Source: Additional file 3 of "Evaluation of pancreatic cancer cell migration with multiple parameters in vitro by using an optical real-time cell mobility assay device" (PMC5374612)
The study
The authors set up the TAXIScan device, a shallow horizontal micro-channel between a silicon chip and glass, to film human pancreatic cancer cell lines and study their responses to the lipid mediator lysophosphatidic acid (LPA).

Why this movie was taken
It compares coatings of the glass coverslip. BxPC3 cells are lined up along one edge of the channel (bottom of each panel) and 100 nM LPA is injected on the opposite side to form a gradient. Five panels, labelled by coating: none, Collagen I, fibronectin (top row); laminin, Matrigel (bottom row). Transmitted-light images taken from below, with no fluorescent marker; 37 °C, channel about 10 µm deep. Images were taken every 5 min for 4 h; no clock is visible in the frames shown, and the file has more frames than time points, so some probably repeat. Scale bar (black, top right) 100 µm.

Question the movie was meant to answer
How do BxPC3 cells behave in an LPA gradient on each coating, in attachment, shape and movement, and do the coatings differ?

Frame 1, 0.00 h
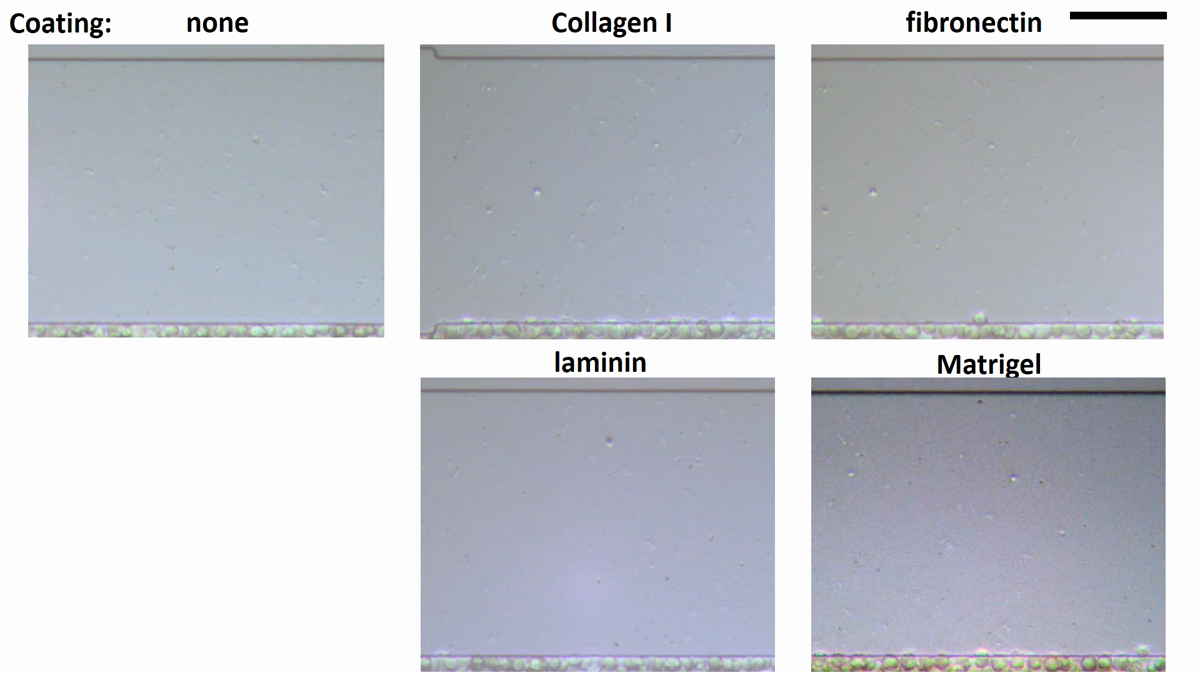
BxPC3 cells, epithelial-type pancreatic cancer cells, wait in a row at the entrance of a channel about 10 µm deep, with LPA supplied from the far side. In other work, LPA acts on G-protein-coupled receptors: Gi signalling promotes Rac-driven protrusion, while G12/13 signalling promotes Rho-driven contraction. To turn those signals into movement, a cell must grip the glass, generally through integrins, extend its front, pull its body forward and release its rear. The coatings offer different integrin ligands: collagen I, fibronectin, laminin, or Matrigel, a basement-membrane mixture rich in laminin and collagen IV. Bare glass offers only what serum or the cells themselves deposit. The experiment therefore asks whether the substrate limits the response to the same attractant.

Most cells are still round, as expected of freshly detached cells that have not yet spread. They look about 15 µm wide, so entering the channel probably requires them to flatten. The channel floor holds no spread cells on any coating. At the lip, however, thin caps, a few with faintly ragged edges, already reach up to about 5 µm inside along much of the row on collagen I and Matrigel, against a few on fibronectin, one on laminin and none on bare glass. Attachment may therefore have begun during loading, although uneven loading could place the rows differently, so no coating effect can be claimed yet.

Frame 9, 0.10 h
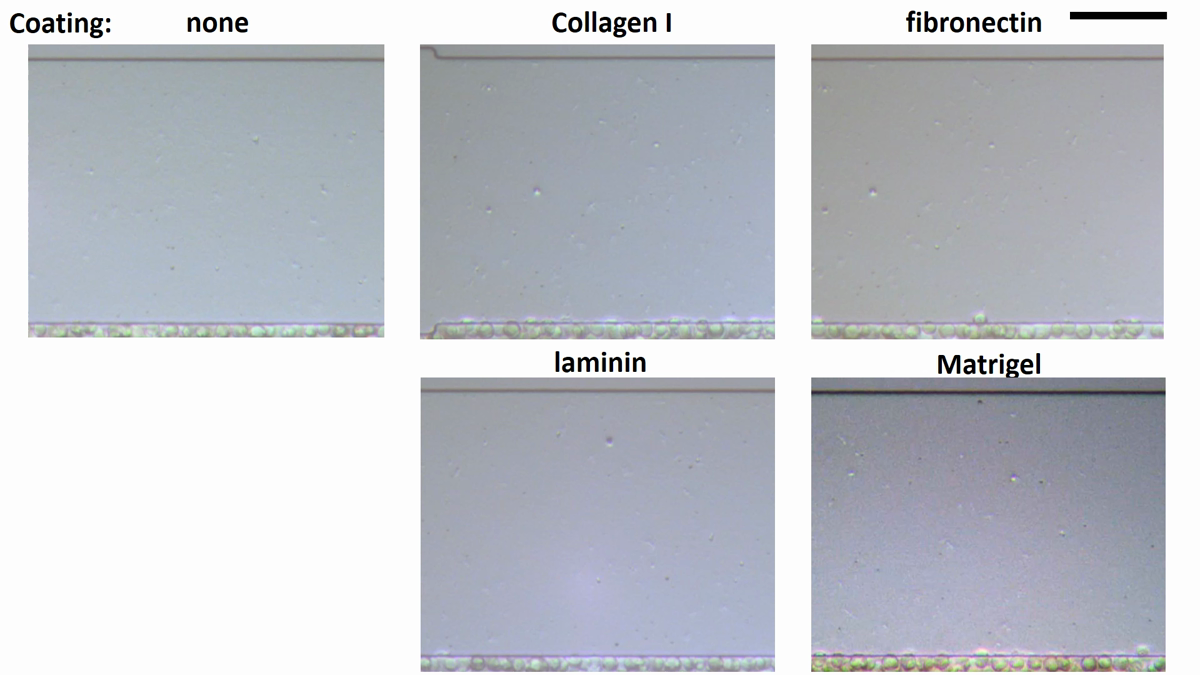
The BxPC3 cells have not visibly responded on any coating, but these frames hold the same 5 min image as the start: every cap and round body at the lip is unchanged. The stillness is therefore a held picture and says nothing about how quickly the cells attach.

Even if minutes had passed, a lack of change would be unsurprising. In other epithelial and carcinoma cells, integrins can bind ligand within minutes, but visible spreading usually takes tens of minutes. LPA must also diffuse across the channel before cells on the opposite side can sense a gradient. Early adhesion or receptor signalling could therefore be under way without showing in transmitted light, and the coatings cannot yet be ranked.

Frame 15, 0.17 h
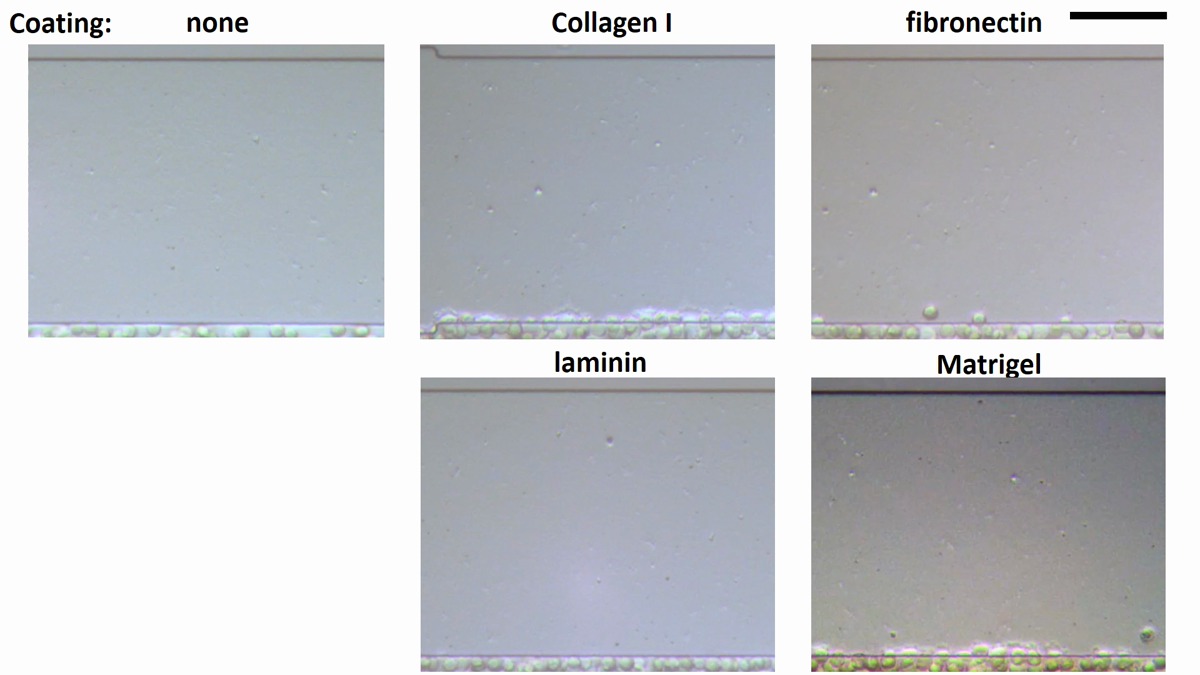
The BxPC3 cells on collagen I and Matrigel have begun to grip and spread. Along much of both rows, cells push thin, bright-edged, irregular margins over the lip, up to about a cell diameter, while many bodies behind stay round. This looks like integrin engagement supporting actin-driven, probably Rac-dependent, lamellipodia. The integrins are probably α2β1 on collagen I and laminin- or collagen-IV-binding ones on Matrigel.

On fibronectin, one cell now lies just inside the channel and another inside on Matrigel, but both are still round, so flow or pushing from the row may have carried them in. The uncoated row has developed gaps, suggesting that cells there adhere weakly and drift off, while the laminin row stays round behind the lip.

All these changes appear in one jump, then nothing moves, which supports repeated frames and leaves their speed unresolved. The coatings now differ in early spreading, but without a no-LPA control the forward bias cannot be called chemotaxis: the open channel is also the only free coated surface ahead.

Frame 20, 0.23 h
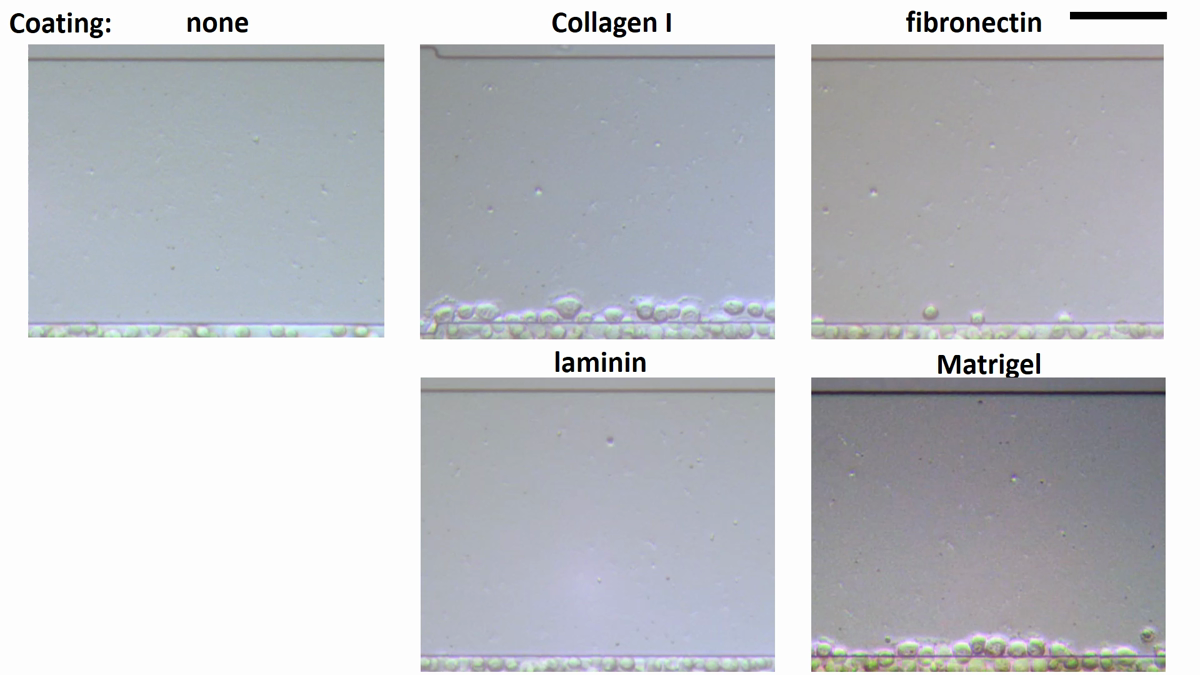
On collagen I and Matrigel, BxPC3 cells have progressed from extending margins to bringing their bodies into the channel. Bodies now sit about one cell diameter past the lip, several with thin, ruffled margins ahead. This fits actin-driven protrusion gripping the coating through integrins, then myosin contraction pulling the body forward. The cells keep to a ragged row, often touching, so cell-cell adhesion may hold them together.

The uncoated and laminin rows stay round behind the lip, so Matrigel's activity probably needs more than its laminin, perhaps collagen IV. On fibronectin, the few cells inside stay put with little spreading, suggesting that they arrived passively and that any attachment is weak.

The advance came in a single step. If that step is 5 min, roughly 3 µm/min is fast for epithelial carcinoma cells, so crowding or flow may have helped. Neither LPA guidance nor sustained migration is established yet.

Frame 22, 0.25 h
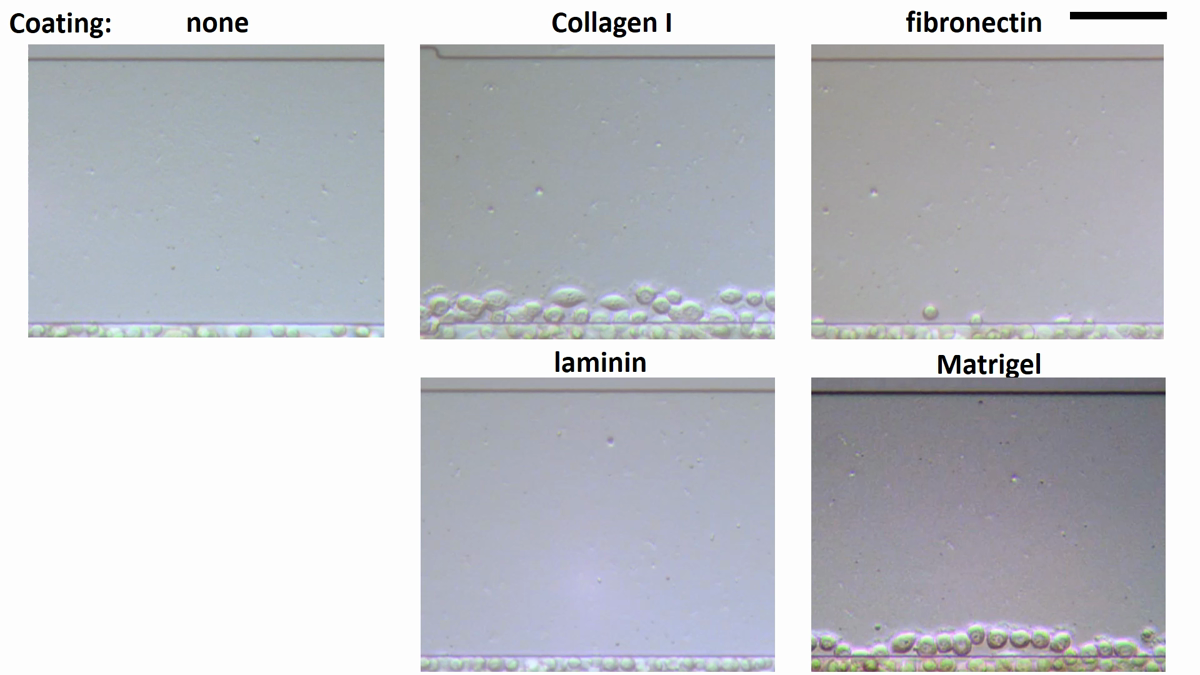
On collagen I and Matrigel, BxPC3 cells are now migrating rather than merely spilling over the lip. On collagen I, the front cells gain roughly another 10 µm and a second rank enters behind them. Two leaders have become lens-shaped, broad across the direction of travel with a thin margin ahead. This fits a wide, probably Rac-driven lamellipodium spread over integrin adhesions, with the thicker cell body drawn along behind.

On Matrigel, the front row advances as a bowed, mostly touching chain, leaving a gap between itself and the lip. This weakens my earlier suggestion of crowding: neighbours behind cannot be pushing across a gap, so these cells probably pull themselves forward, perhaps linked by cadherin junctions.

The uncoated and laminin rows still do not enter, and the few cells on fibronectin remain compact near the lip. Adhesion therefore seems to limit entry, but guidance by LPA remains unproven.

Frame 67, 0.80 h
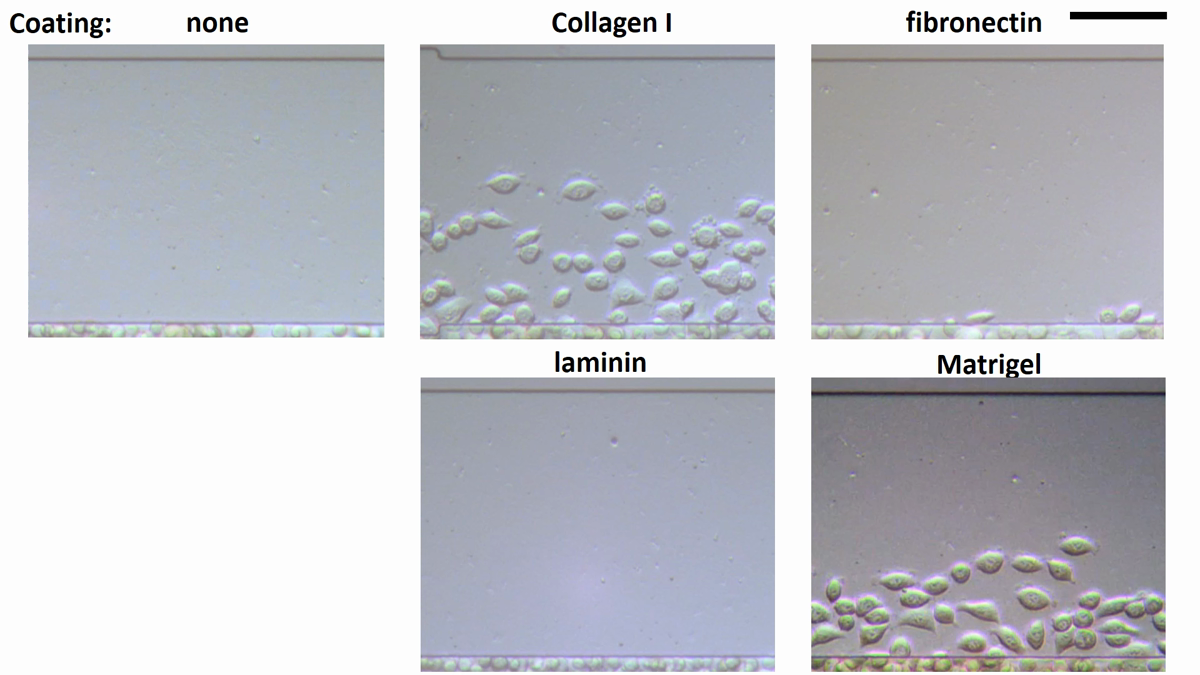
BxPC3 cells on collagen I and Matrigel now sustain migration, repeatedly protruding, gripping and releasing. Collagen I leaders gain about 115 µm and pass mid-channel, while the furthest Matrigel cell gains roughly 90 µm. At the labelled times that is about 3 µm/min, and it continues across open gaps, so my earlier appeal to crowding or flow now looks unlikely. Many cells stay lens-shaped, broad across their path, consistent with wide lamellipodia and efficient rear release. Some Matrigel followers have pointed ends, perhaps from slower detachment.

Both fronts loosen into separate cells, so stable cadherin links are probably not needed. Contact repulsion from followers could still bias movement forward, leaving chemotaxis unproven.

On fibronectin, the round cell inside slips back to the lip, and another enters, spreads slightly, then partly retreats. Cells can engage this coating, but probably too weakly to hold ground. None enters on laminin or bare glass, so the LPA supply alone does not bring cells in.

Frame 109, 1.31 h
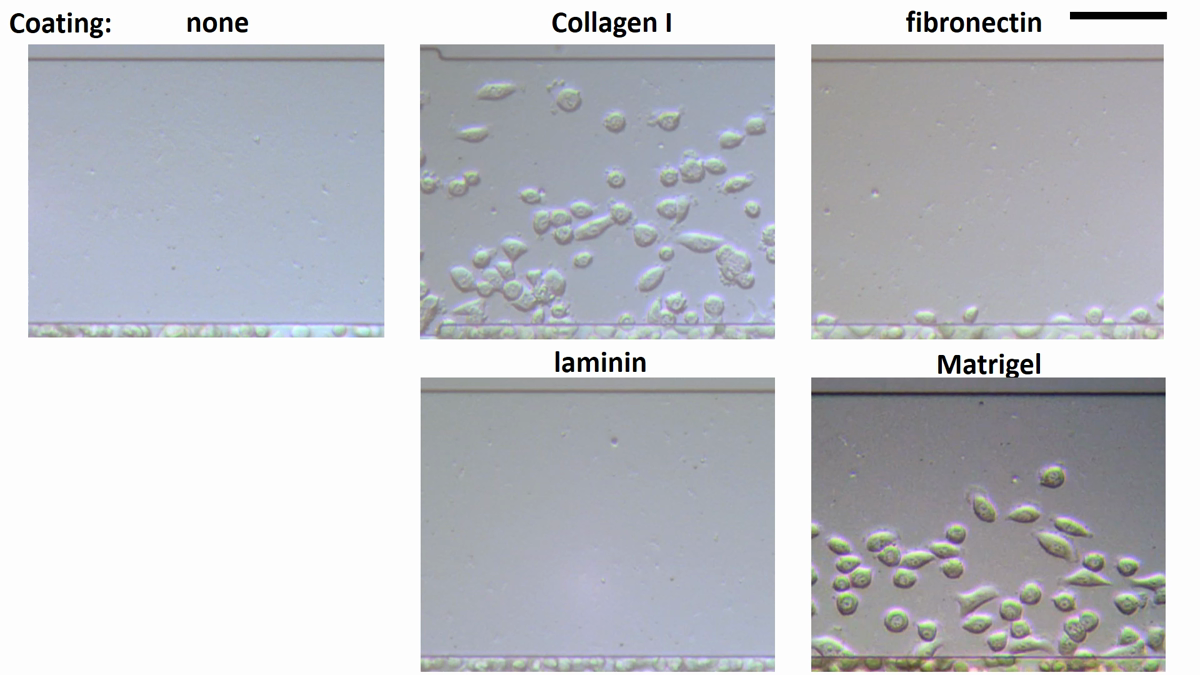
BxPC3 cells on collagen I and Matrigel remain motile, but the collagen I leaders are now clearly ahead. The two leaders gain about 95 µm in 30 min, still near 3 µm/min, and come within about 35 µm of the LPA side. The furthest Matrigel cell gains about 70 µm and passes mid-channel, with its nearest companions gaining 50-60 µm. Behind the fronts the coatings differ less: tracked cells advance on average roughly 1.4 µm/min on collagen I and 1.2 µm/min on Matrigel, within the scatter.

The Matrigel leader alternates between a broad lens and a compact shape as it advances, consistent with cycles of Rac-driven protrusion, myosin contraction and rear release. Nearer the lip, a flatter, widely spread Matrigel cell moves only about 10-15 µm, so grip alone does not give speed; its adhesions probably turn over too slowly. A knobbly clump on collagen I also lags.

Leaders keep going with open space around them, so continuing contact repulsion cannot explain their forward bias; intrinsic persistence or LPA guidance could.

On fibronectin, more cells reach the lip, but the spread one rounds up without net progress. Laminin and bare glass remain empty.

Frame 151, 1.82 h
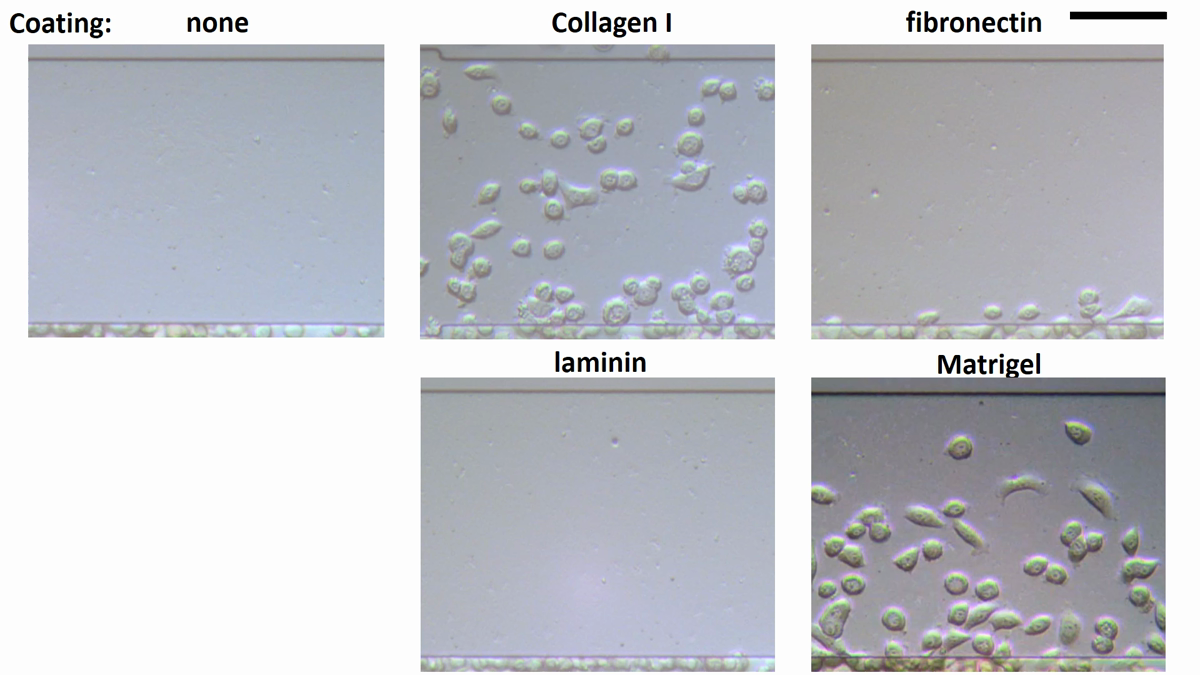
On collagen I, the first BxPC3 cells complete the crossing: the leaders reach the LPA side, where one cell now lies past the edge, and others gather just short of it. The knobbly clump barely moves while single cells pass it, so sharing a good substrate does not ensure motility.

On Matrigel, speed varies from cell to cell. The leader gains about 45 µm, but nearly all of it early, then stalls and turns obliquely about 40 µm from the LPA side. A neighbour gains about 60 µm, putting out brief ruffles ahead. A third stretches into an arched crescent and nearly stops, with its ends trailing, as if adhesions there resist myosin-driven retraction. Slow release could explain such stalls, and receptor saturation near the source might slow the leader. But average advance toward LPA is falling on both coatings, to roughly 0.8 µm/min on collagen I and 0.6 on Matrigel, so not all of the slowing need come from Matrigel.

Fibronectin now supports modest entry: one cell sits about 30 µm inside and another spreads broadly at the lip, so adhesion there is delayed rather than absent. On laminin, one or two cells push thin margins a few micrometres over the lip, the first sign that they can probe this coating, but none enters. Bare glass remains empty.

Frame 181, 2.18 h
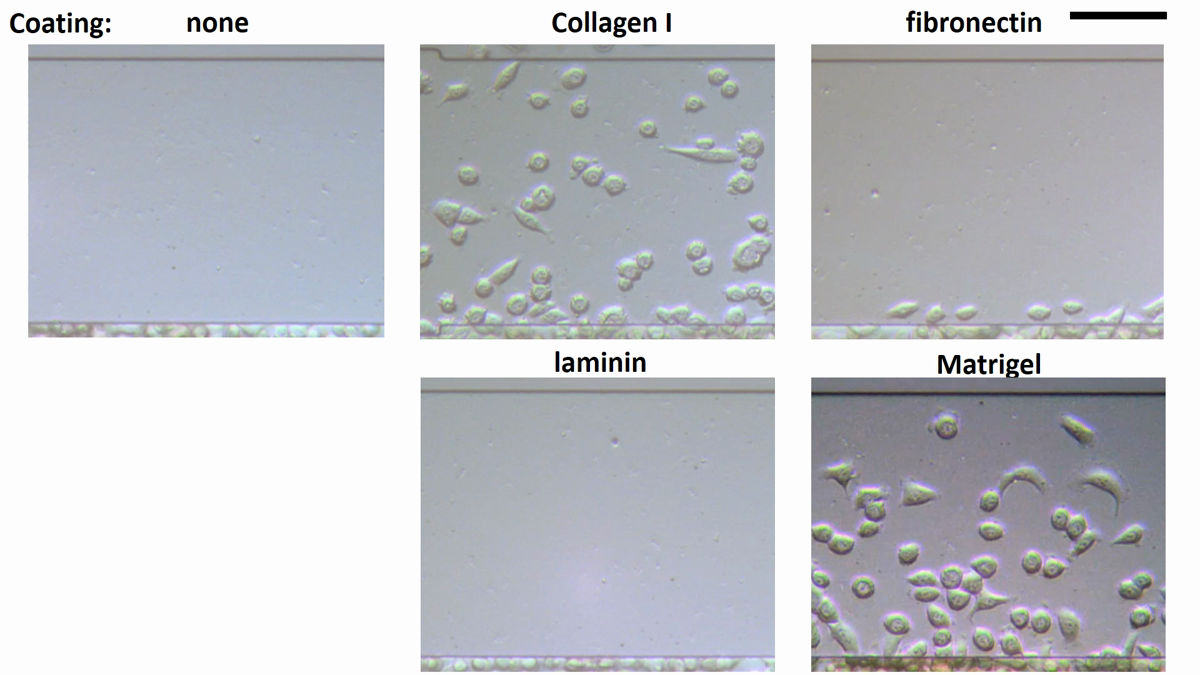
BxPC3 cells on Matrigel and collagen I are both losing net progress toward LPA while staying active: tracked cells still shift about 1.5 µm/min, but their average advance is down to roughly 0.3 µm/min on collagen I and 0.1 on Matrigel. A slowdown shared by two coatings suggests a common cause, such as a fading gradient, receptor desensitisation or crowding, on top of any slow release on Matrigel.

That release still looks limiting for single Matrigel cells. The stalled leader makes no clear headway and stretches obliquely, while its neighbour gains only about 20 µm despite ruffling ahead and, briefly, behind, as if its front-rear polarity is unstable. The earlier crescent stays nearly in place, and a second cell bends into the same shape, with a broad margin ahead and trailing ends. Further back, a long spindle abruptly shortens into a compact cell, as expected when stretched adhesions give way under myosin tension. Collagen I leaders crossed this zone about half an hour earlier, so the comparison cannot rule out LPA receptor saturation.

Some collagen I followers continue into the final third, though one spindle stretches sideways to about 80 µm.

On fibronectin, more cells occupy the lip, but the deepest falls back and the spread cell shifts sideways. Those cells grip and move without net advance. Laminin cells only peep over the lip; bare glass remains empty.

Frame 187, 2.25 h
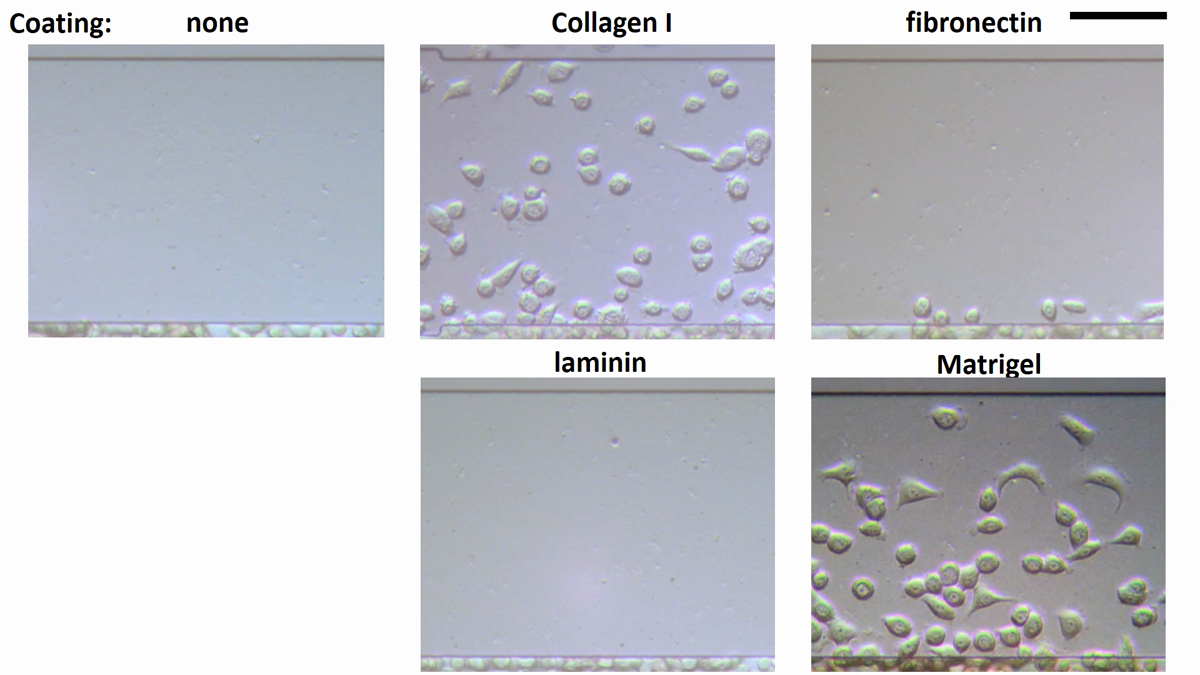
On collagen I, BxPC3 cells are now mostly changing shape and partners rather than advancing. A spindle next to a pair rounds into a compact cell and shifts about 20 µm, and touching groups rearrange or separate, so their contacts look short-lived. Average advance toward LPA is about zero, although bodies still shift more than 1 µm/min; perhaps the LPA gradient has flattened, or collisions now reset polarity. The long sideways spindle seems to shorten into a broad oval body, consistent with contraction after one end lets go, while the small cell that lay against it becomes a thin-tailed spindle. With one 5 min step between the two shapes, which cell became which is not certain.

On Matrigel, the leader's neighbour flattens and gains roughly 10 µm, passing the stationary oblique cell. Both crescents hold position, and a triangular cell widens without travelling, again suggesting protrusion outpaces adhesion release.

On fibronectin, several elongated cells at the lip shorten or round up, as expected if contraction overcomes weak adhesions. Laminin and bare glass remain empty.

